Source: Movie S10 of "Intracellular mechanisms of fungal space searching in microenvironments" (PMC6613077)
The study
The authors grow the filamentous fungus Neurospora crassa in transparent microfluidic chips made of PDMS (a soft, elastic polymer) and use live laser-scanning confocal microscopy to see how the inside of a hypha behaves when walls, corners and channels constrain its growth, compared with open agar or large chambers.

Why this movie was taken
It follows the microtubules of one hypha growing through a string of lateral obstacles, a more complex geometry than a plain wall. The strain carries GFP-tagged beta-tubulin (Bml-sGFP), so the fluorescence reports microtubules; it is shown here in a red-orange-yellow colour scale whose meaning is not stated for this movie. Three panels show the same field: left, fluorescence; middle, differential interference contrast, showing the hypha and the PDMS structures; right, overlay of the two. The hypha enters from the right side of each panel. Scale bar 10 µm. The frame interval is not stated and no clock is printed.

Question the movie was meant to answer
How do the hypha's shape, its growth path and the arrangement of its microtubules behave as it meets the obstacles?

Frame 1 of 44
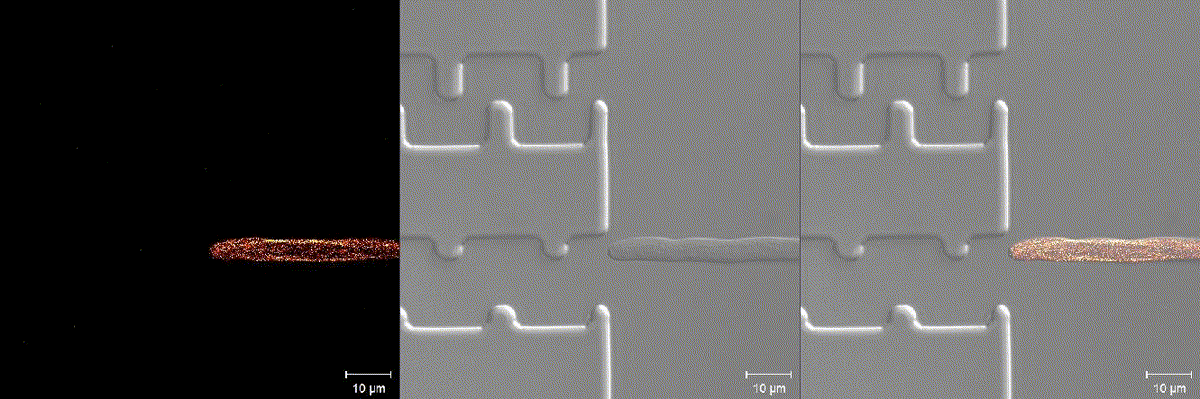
A leading hypha of *Neurospora crassa* has reached the mouth of an obstacle-lined channel and is still growing as a nearly straight tube about 5 µm wide. Such a hypha extends only at its apex: turgor stretches the new wall while secretory vesicles, gathered at the tip in the Spitzenkörper, deliver membrane and wall-building enzymes. In other work, microtubules running along the hypha act as long-distance tracks for vesicles and nuclei and help keep growth straight, while actin handles final delivery at the apex.

Here Bml-sGFP marks tubulin, both polymerised and free. Behind the tip it forms long strands parallel to the growth axis, clearest along the flank nearer the upper wall, with a fainter line along the opposite flank. Toward the apex the signal is grainy and single filaments cannot be resolved, so this frame cannot show whether microtubules reach the tip or where the Spitzenkörper lies.

The tapered apex sits just below the corner of the entrance and shows no obvious flattening or bending. If it holds its course, it will run into the first knob on the upper wall, although the channel is several hyphal widths across. The experiment asks whether the tip turns, deforms or branches there, and whether its microtubules follow.

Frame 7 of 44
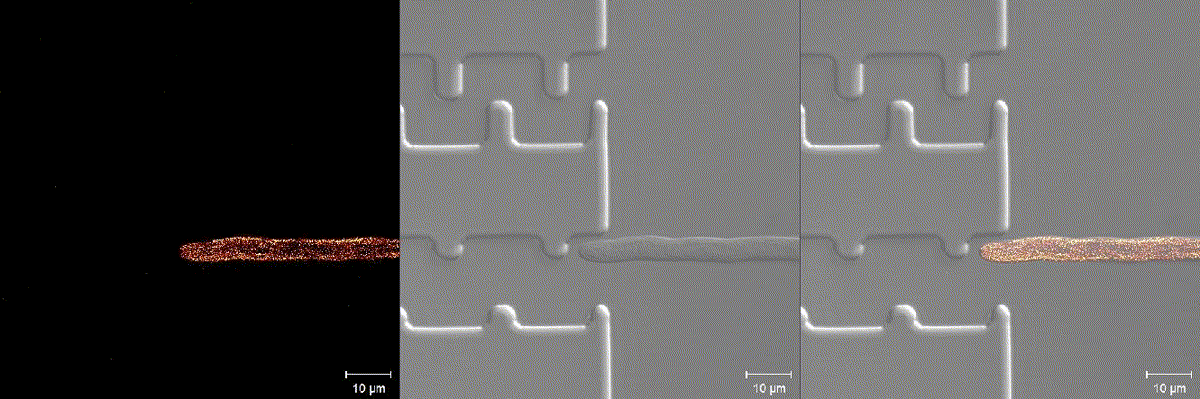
The hypha pushes into the channel by steady apical extension, adding about 7 µm of tube at a near-constant 1 µm or so per frame. The older flank supports this: a shallow bulge on its upper side stays in place while the apex moves away from it, as expected if the wall behind the tip has already stiffened and only the apex yields to turgor.

The apex is now roughly 2 µm from the first knob and heading almost straight at it. It has neither slowed nor turned, although most of the channel lies open below. That gives no sign of obstacle sensing at a distance; a response would probably need contact.

Tubulin signal fills the new tube to the apex without visible delay, and strands still run lengthwise along both flanks. Their bright stretches differ from frame to frame, but noise makes it impossible to separate microtubule turnover from strands moving in and out of focus.

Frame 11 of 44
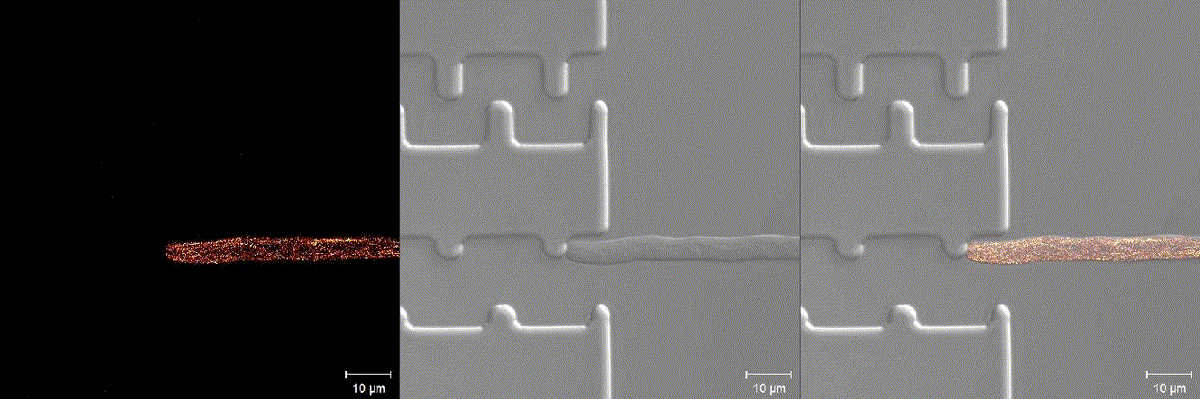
The hypha has met the first knob, and its extension falls sharply. The apex advances a little over 1 µm per frame until it reaches the knob around frame 9, then about 0.65 µm in the next frame and 0.3 µm in the one after. Because the slowdown coincides with arrival, it fits mechanical resistance at contact and supports the earlier view that the knob is not sensed at a distance.

The front of the tube now looks blunter, and its lower flank, facing the open channel, bulges outward by roughly half a micrometre. Turgor and vesicle delivery probably continue while the knob blocks the pole, so the soft wall yields more on the free side. The last advance also carries the apex across the knob's near face, so the elastic knob may be giving slightly or the tip may be riding onto its edge. Neither a branch nor a committed turn is visible yet.

Tubulin signal still fills the apex, and lengthwise strands persist along the flanks farther back. No microtubule retreat or reorientation can be resolved, nor can the Spitzenkörper's position.

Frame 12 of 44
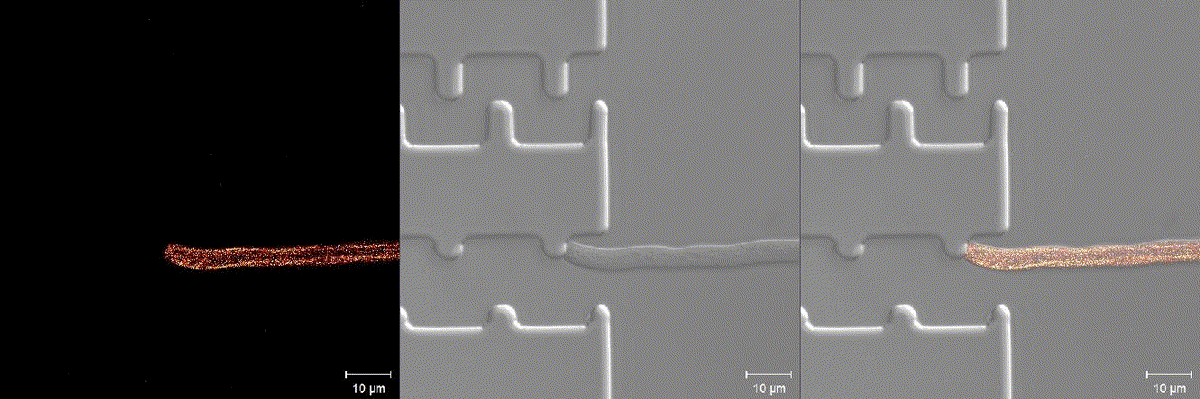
The hypha now buckles: its apex stays pinned against the knob while the tube behind it swings into open space. The tip gains only about 0.3 µm, but the shank shifts sideways by about 2 µm within one frame along the stretch some 15-25 µm behind the apex, falling to about 0.7 µm at the edge of the field, while the channel walls stay still. Stiffened wall cannot grow sideways this way, so the tube is probably bending as a whole. Continued turgor-driven extension against a blocked tip would load it like a column until it bows; a push from elsewhere along the hypha is possible, since even the far end of the visible tube moves.

The apex now forms a narrower nose angled up at the knob, with a rounded lower shoulder behind it. This makes bending more important than my last note suggested, although local yielding of soft wall may still contribute to the shoulder.

Lengthwise tubulin strands follow the curve along both flanks without a visible break, so the microtubule array bends with the cell. Their sharper appearance may be a focus change.

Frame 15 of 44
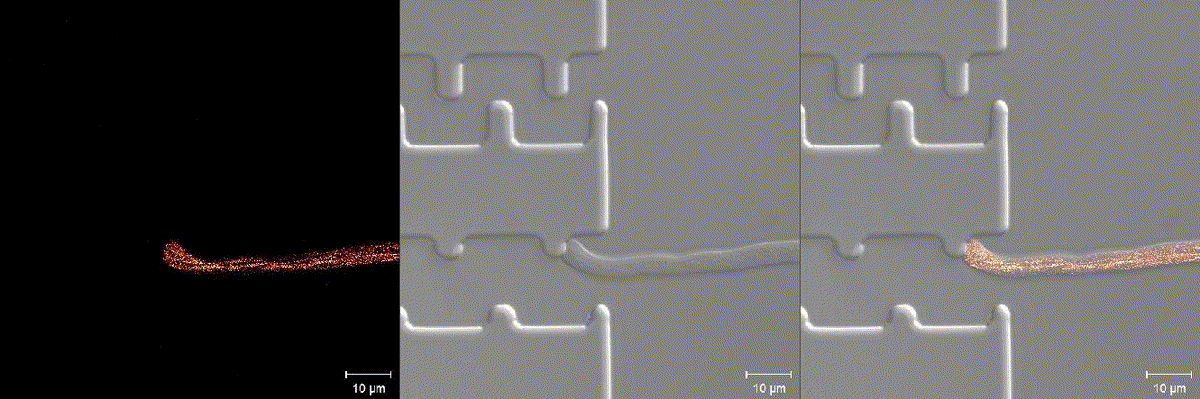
The pinned hypha bends further, with its tip now deflected toward the upper wall, into the notch between the first knob and the entrance corner, rather than around the knob into open channel. The shank swings out by another 1.6 µm or so by frame 13, nearly as far as in the frame before, making roughly 3.5 µm in all; afterwards it largely holds, while the bend just behind the apex sharpens. Forward extension has all but stopped, at 0.2 µm per frame or less, and the nose creeps up by less than about 1 µm. This fits a tube that relieved most of its compression by bowing and whose tip still yields slowly against the knob. Lever-like rotation about the contact point could produce the same tilt without much new wall.

Tubulin signal continues around the bend into the blunt apex, so the bend does not visibly break the array. In the shank, the signal narrows to roughly 2 µm although the hypha stays about 4 µm wide, and it lies near the tube's axis, leaving both flanks empty. A section grazing the top or bottom of a cylinder would look like this, so the bowed shank has probably also tilted out of the focal plane; microtubules bunching along the axis could contribute. No branch has formed.

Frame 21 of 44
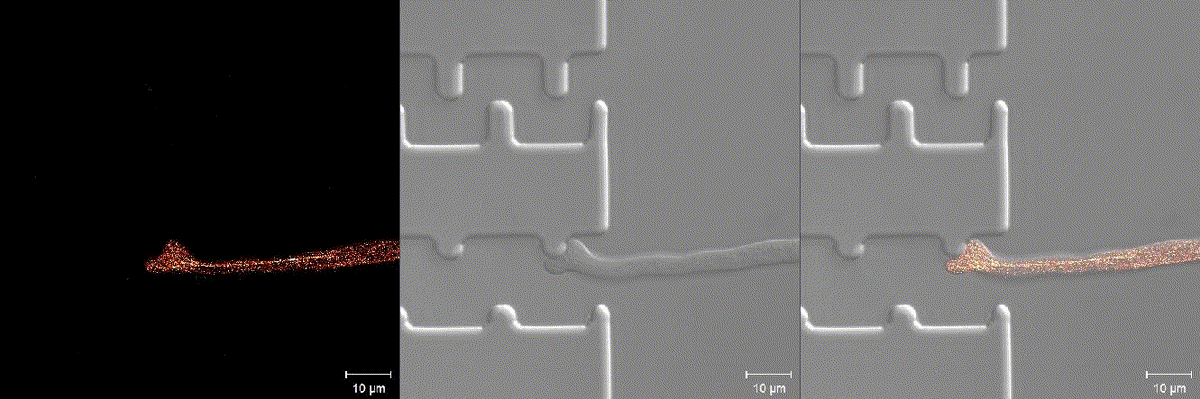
The hypha escapes the block by growing from a new site: the lower shoulder of the trapped apex puts out a narrower tip, roughly 3 µm wide, that passes beneath the knob into open channel. It begins as a slight bulge at frames 16-17, is distinct by frame 18, and reaches about 4 µm by frame 21, at roughly 0.7-0.8 µm per frame once established, slower than before contact. The original nose stays in the notch without advancing, so growth has been redirected. Vesicle delivery has probably shifted to the less confined wall, either because the Spitzenkörper moved or because a second one formed; neither is visible. The early bulge on this flank may have been a precursor.

The shank keeps its bend, so little of this advance comes from the tube sliding forward. Tubulin fills the outgrowth as it forms, while a strong lengthwise strand runs through the bowed shank toward its base, along the tube's axis or slightly to the inner side of the bend. Microtubules could thus supply the new tip by a fairly direct route, but the shank is only partly in focus and noise hides whether filaments enter the outgrowth. The old nose retains its tubulin signal.

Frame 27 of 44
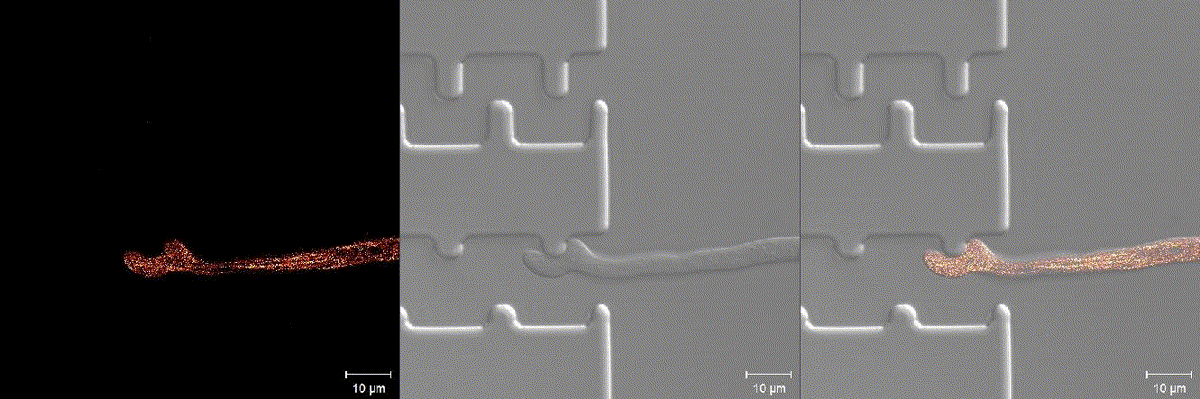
The new outgrowth has taken over as the leading tip: it adds about 5 µm in six frames, averaging 0.8 µm per frame, close to the pace before contact. It also swells from about 3 to 4.5 µm, nearly the width of the parent tube, as expected if vesicle supply to this site has increased and become stable. The old nose stays wedged in its notch without growing, so there is effectively one active apex.

Once past the knob, the tip tilts toward the upper wall, wrapping the far side of the obstacle instead of heading for mid-channel. Faster wall expansion on the lower side, or partial recovery of the original heading, could explain this; neither can be proved here. Far behind, the shank near the edge of the field has eased back about 0.7 µm since frame 13, while the bow nearer the knob stays. The far part may be springing back as compression falls.

Tubulin fills the lengthening tip throughout, but also remains in the idle nose, so the signal does not mark growth alone. At the bend the signal, already weakened since the tube bowed, is faintest around frames 24-26, although the tube keeps its width, while parallel strands persist farther back. Fewer microtubules or a bend out of focus could cause that; thin strands still cross it.

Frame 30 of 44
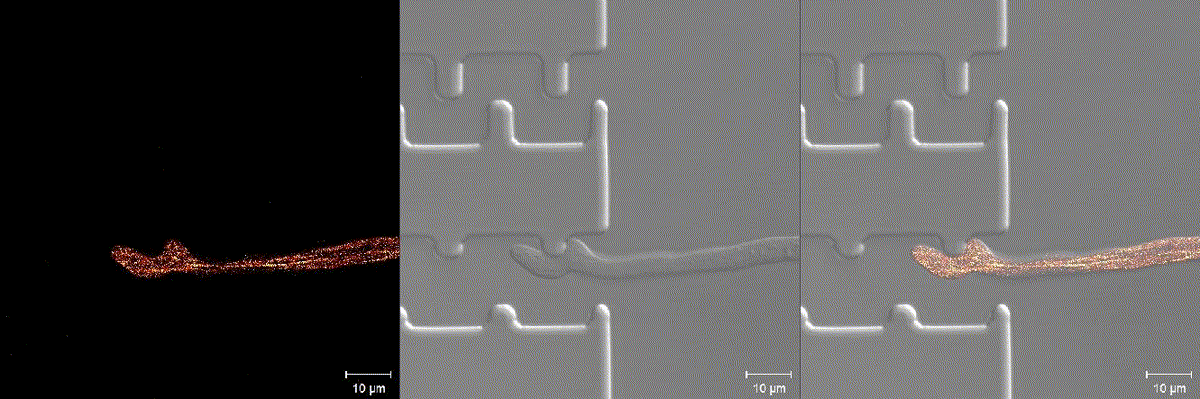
The new leading tip has regained roughly its pre-contact pace, adding about 3 µm of tube in three frames, close to 1 µm per frame. Its upward tilt has also become a steady course: the apex climbs obliquely toward the upper wall beyond the first knob, with the wall only about 2 µm away, rather than hugging the obstacle or turning to mid-channel. Because it is now clear of the knob, contact alone no longer explains this heading. The apical growth machinery probably holds its set direction until something blocks it again.

The old nose stays in its notch and the shank keeps its bend, so extension remains apical and confined to one site.

Lengthwise tubulin strands now cross the bend more clearly and pass below the old nose along the outgrowth's lower flank. That supports a continuous microtubule route toward the active tip, and makes the earlier dimming at the bend look more like a focus effect or a temporary change than lasting loss. Filaments still cannot be followed to the apex.

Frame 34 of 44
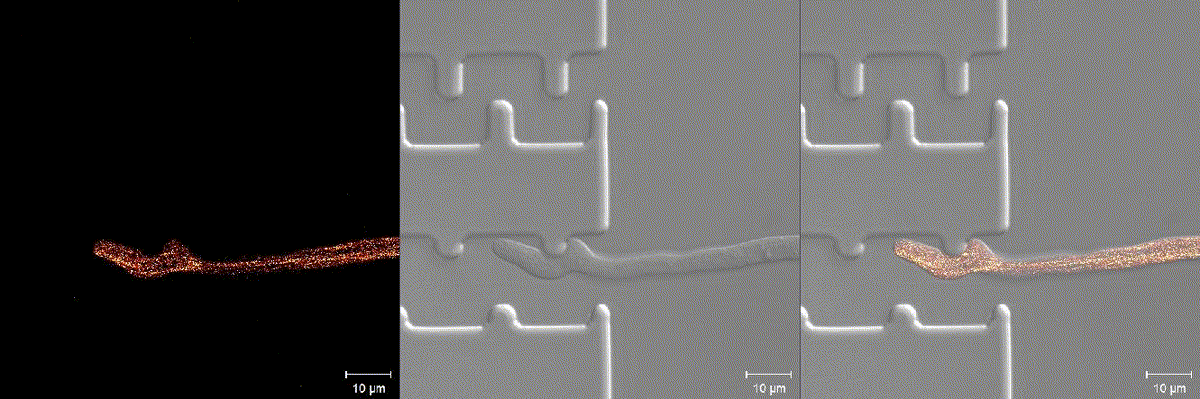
The new leading tip keeps extending apically but turns more parallel to the upper wall. It adds about 4 µm in four frames, still near 1 µm per frame, while most of its approach to the wall occurs by frame 32. Its upper edge is now only about 1 µm from the wall, and the apex points toward the second knob, roughly 6-7 µm ahead. The flattening could be steric guidance by the wall, but no clear contact is visible; the hypha may instead be recovering its original heading. This revises my last note: the oblique course was not steady.

The trapped nose and bent shank hold their shape, so growth remains at the new apex. Lengthwise tubulin strands pass below the nose, and by frame 34 a brighter line follows the outgrowth's lower flank well toward the apex. That strengthens the case for microtubules realigning along the new growth axis, although noise still hides their ends. Tubulin persists in the idle nose.

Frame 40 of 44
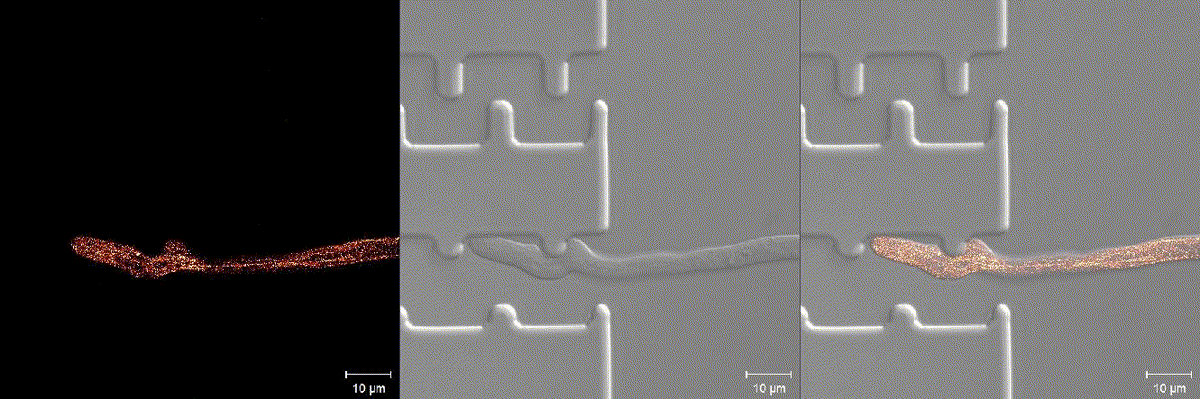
The new leading tip closes on the next obstacle and slows before it gets there. It adds about 1 µm per frame until frame 37, then only about 0.6-0.7, ending a little over 1 µm from the second knob after gaining about 5 µm. The slowdown begins as the apex's upper flank closes to the edge of the channel wall, so drag or partial confinement there is the likelier cause; a normal growth fluctuation is also possible, and this is weak evidence for sensing the knob at a distance.

The tip still converges on the wall at a shallow angle of about 12°, while the trapped nose and the bend beside it stay put, so growth remains at one apex.

Lengthwise tubulin strands still cross the bend, but their course varies, sometimes along its inner side. The lower-flank line in the outgrowth lasts to about frame 36 or 37; by frames 38-40 the brightest signal lies along the outgrowth's middle instead. Filaments there may be shifting or moving through focus, so the line was weak evidence for stable realignment. Grainy signal fills the growing tip, but the idle nose has become dimmer relative to it since about frame 33, perhaps because tubulin or microtubules are leaving it, or because it is drifting out of focus.

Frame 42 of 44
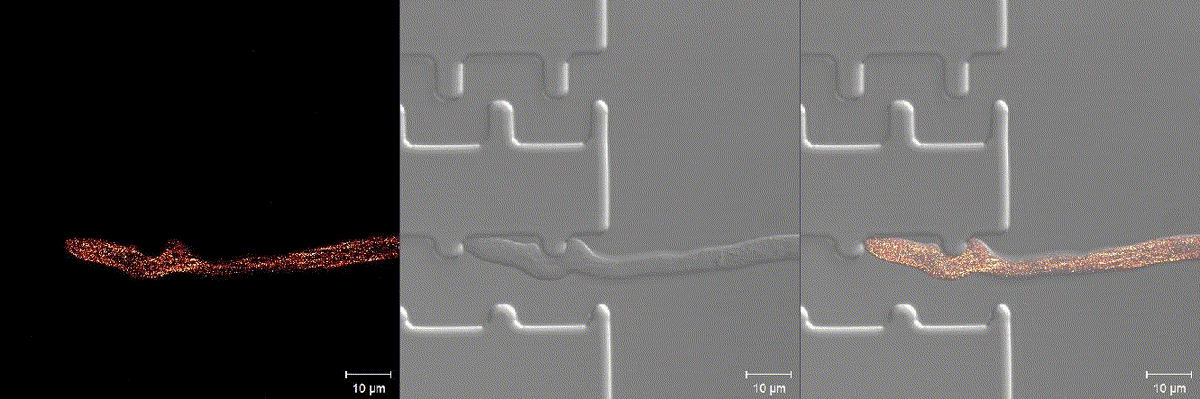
The new leading tip has now run into the second knob. It gains about 1 µm by frame 41, all but closing the last gap, then only about 0.2 µm by frame 42. Averaged over the two frames it still advances about 0.6 µm per frame, the same reduced pace it has kept since its upper flank reached the wall. The single small step is therefore too little to call an arrest like the one at the first knob. Drag along the wall remains a reasonable explanation for the earlier slowing, with resistance from the knob only now being added.

The apex lies against the upper wall and shows no measurable widening behind its front, so turgor has not yet visibly spread the soft wall on the free side, and no new outgrowth exists. The shank has not bowed further, and the old nose stays idle.

At frame 41, lengthwise tubulin strands curve through the bend below the old nose toward the outgrowth; they are less distinct at frame 42. Grainy signal still fills the apex, so no microtubule withdrawal on contact is visible.

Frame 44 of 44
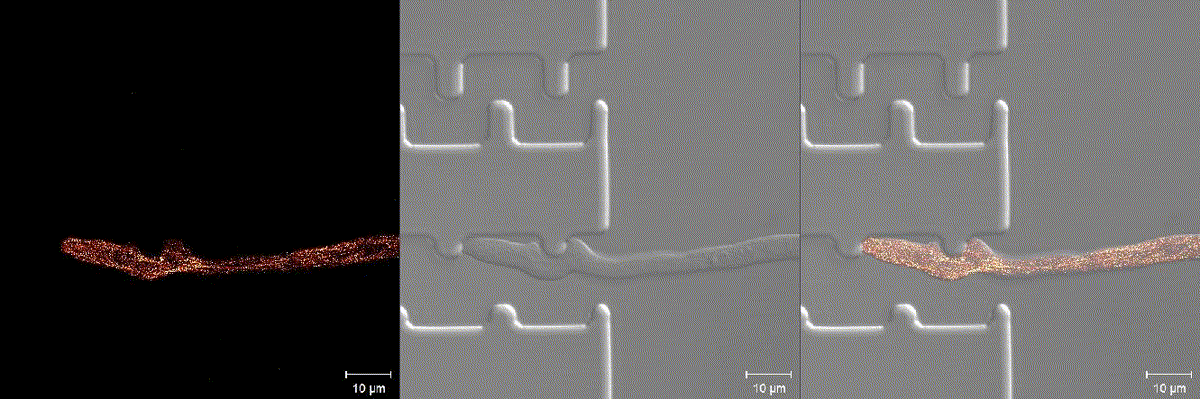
The new leading tip is pressing into the second knob and still creeping forward, gaining roughly 1 µm over two frames, about half its free pace. This is impeded growth, milder so far than at the first knob, where extension all but stopped within a few frames of contact. The front looks flatter where it meets the obstacle, as expected if turgor and continuing vesicle delivery spread soft wall against a surface that blocks its pole, though its width has hardly changed. The apex now overlaps the knob's near face, so the elastic knob may be yielding slightly or the tip riding onto its edge.

The bend beside the first knob and the shank hold their shape within measurement error, so the hypha shows no second buckling. No new outgrowth has formed either; at the first knob, one began about seven frames after contact, so the movie ends too early to show whether that escape is repeated.

Tubulin signal fills the flattened apex, and lengthwise strands run from the shank through the bend below the idle nose, continuing along parts of the outgrowth's flanks. Their exact paths vary between frames, but the array keeps following the redirected cell. The idle nose is now clearly dimmer than the growing tip. Whether individual microtubules reach the apex remains unresolved.

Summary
A *Neurospora* hypha extends only at its apex, where turgor stretches new wall built from delivered vesicles, while the older tube is stiff. Here it grew at about 1 µm per frame (interval not stated) until it met the first knob around frame 9. Extension then fell to about 0.3 µm per frame by frames 10-12 and almost stopped at frames 12-15. Meanwhile the tube bowed sideways by about 3.5 µm within two frames (12-13), probably because a blocked, still-pushing tip loaded it like a column. The tip deflected into the notch beside the entrance by frame 15. From frames 16-18 its free lower shoulder produced a narrower outgrowth, which passed beneath the knob, widened from about 3 to 4.5 µm by frame 27, and became the only growing apex. It regained about 1 µm per frame, climbed toward the upper wall, then flattened its course by frame 34. From about frame 37, as its upper flank met the wall, it slowed to about 0.6 µm per frame. It reached the second knob around frames 41-42 and was still creeping against it at frame 44. Lengthwise tubulin strands followed the bent cell throughout.

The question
The movie answers this partly. Shape and path are clear: the hypha grows straight into the obstacle without visible avoidance, slows on contact (frame 11), bows (12-13), deflects (15) and escapes from a new lateral site (18-27), leaving the old nose idle. It then meets the second knob slowed and flattened (42-44), but the movie ends before any escape.

For microtubules, lengthwise strands bend with the shank (frame 12) and often cross the bend toward the new tip (30, 34, 44), so the array broadly follows the cell. In the bowed shank the visible strands run near the axis or slightly to the inner side (15-21), but the tube there is probably partly out of the focal plane, so flank microtubules could be missed. Noise, focus and free tubulin hide filament ends, the timing of realignment and whether microtubules lead or follow the redirection.

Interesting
The shank swings by up to 2 µm in one frame (12) and almost as far in the next. The bow near the knob then stays, while the part near the edge of the field eases back about 1 µm, to its original line by about frame 34. This could be elastic buckling that relaxes at the far end and is held by the trapped nose. I am fairly sure of the bending, less of its cause. Deformable pillars could measure tip force, and severing or freeing the pinned tip would show whether the shank springs back.

The abandoned nose stops growing while its tubulin signal is still strong. From about frame 33 it dims by roughly a quarter relative to the growing tip, but never empties. Tubulin presence is therefore not enough for growth; perhaps the Spitzenkörper or secretion moved to the outgrowth, and the late dimming is microtubules leaving or a focus change. The arrest is clear, the mechanism a guess. Imaging a Spitzenkörper or exocyst marker with tubulin would show whether it moves or a second one forms.

After passing the knob, the outgrowth turns back toward the hypha's original heading (frames 30-34), though it still converges on the wall at about 12°. Return to the earlier direction after an obstacle is described in this species as directional memory, attributed to the Spitzenkörper and microtubules together [PMC12109565]. Wall guidance could also explain it; one hypha cannot separate them. Removing the wall beyond the knob, with and without microtubule depolymerisation, would test both.

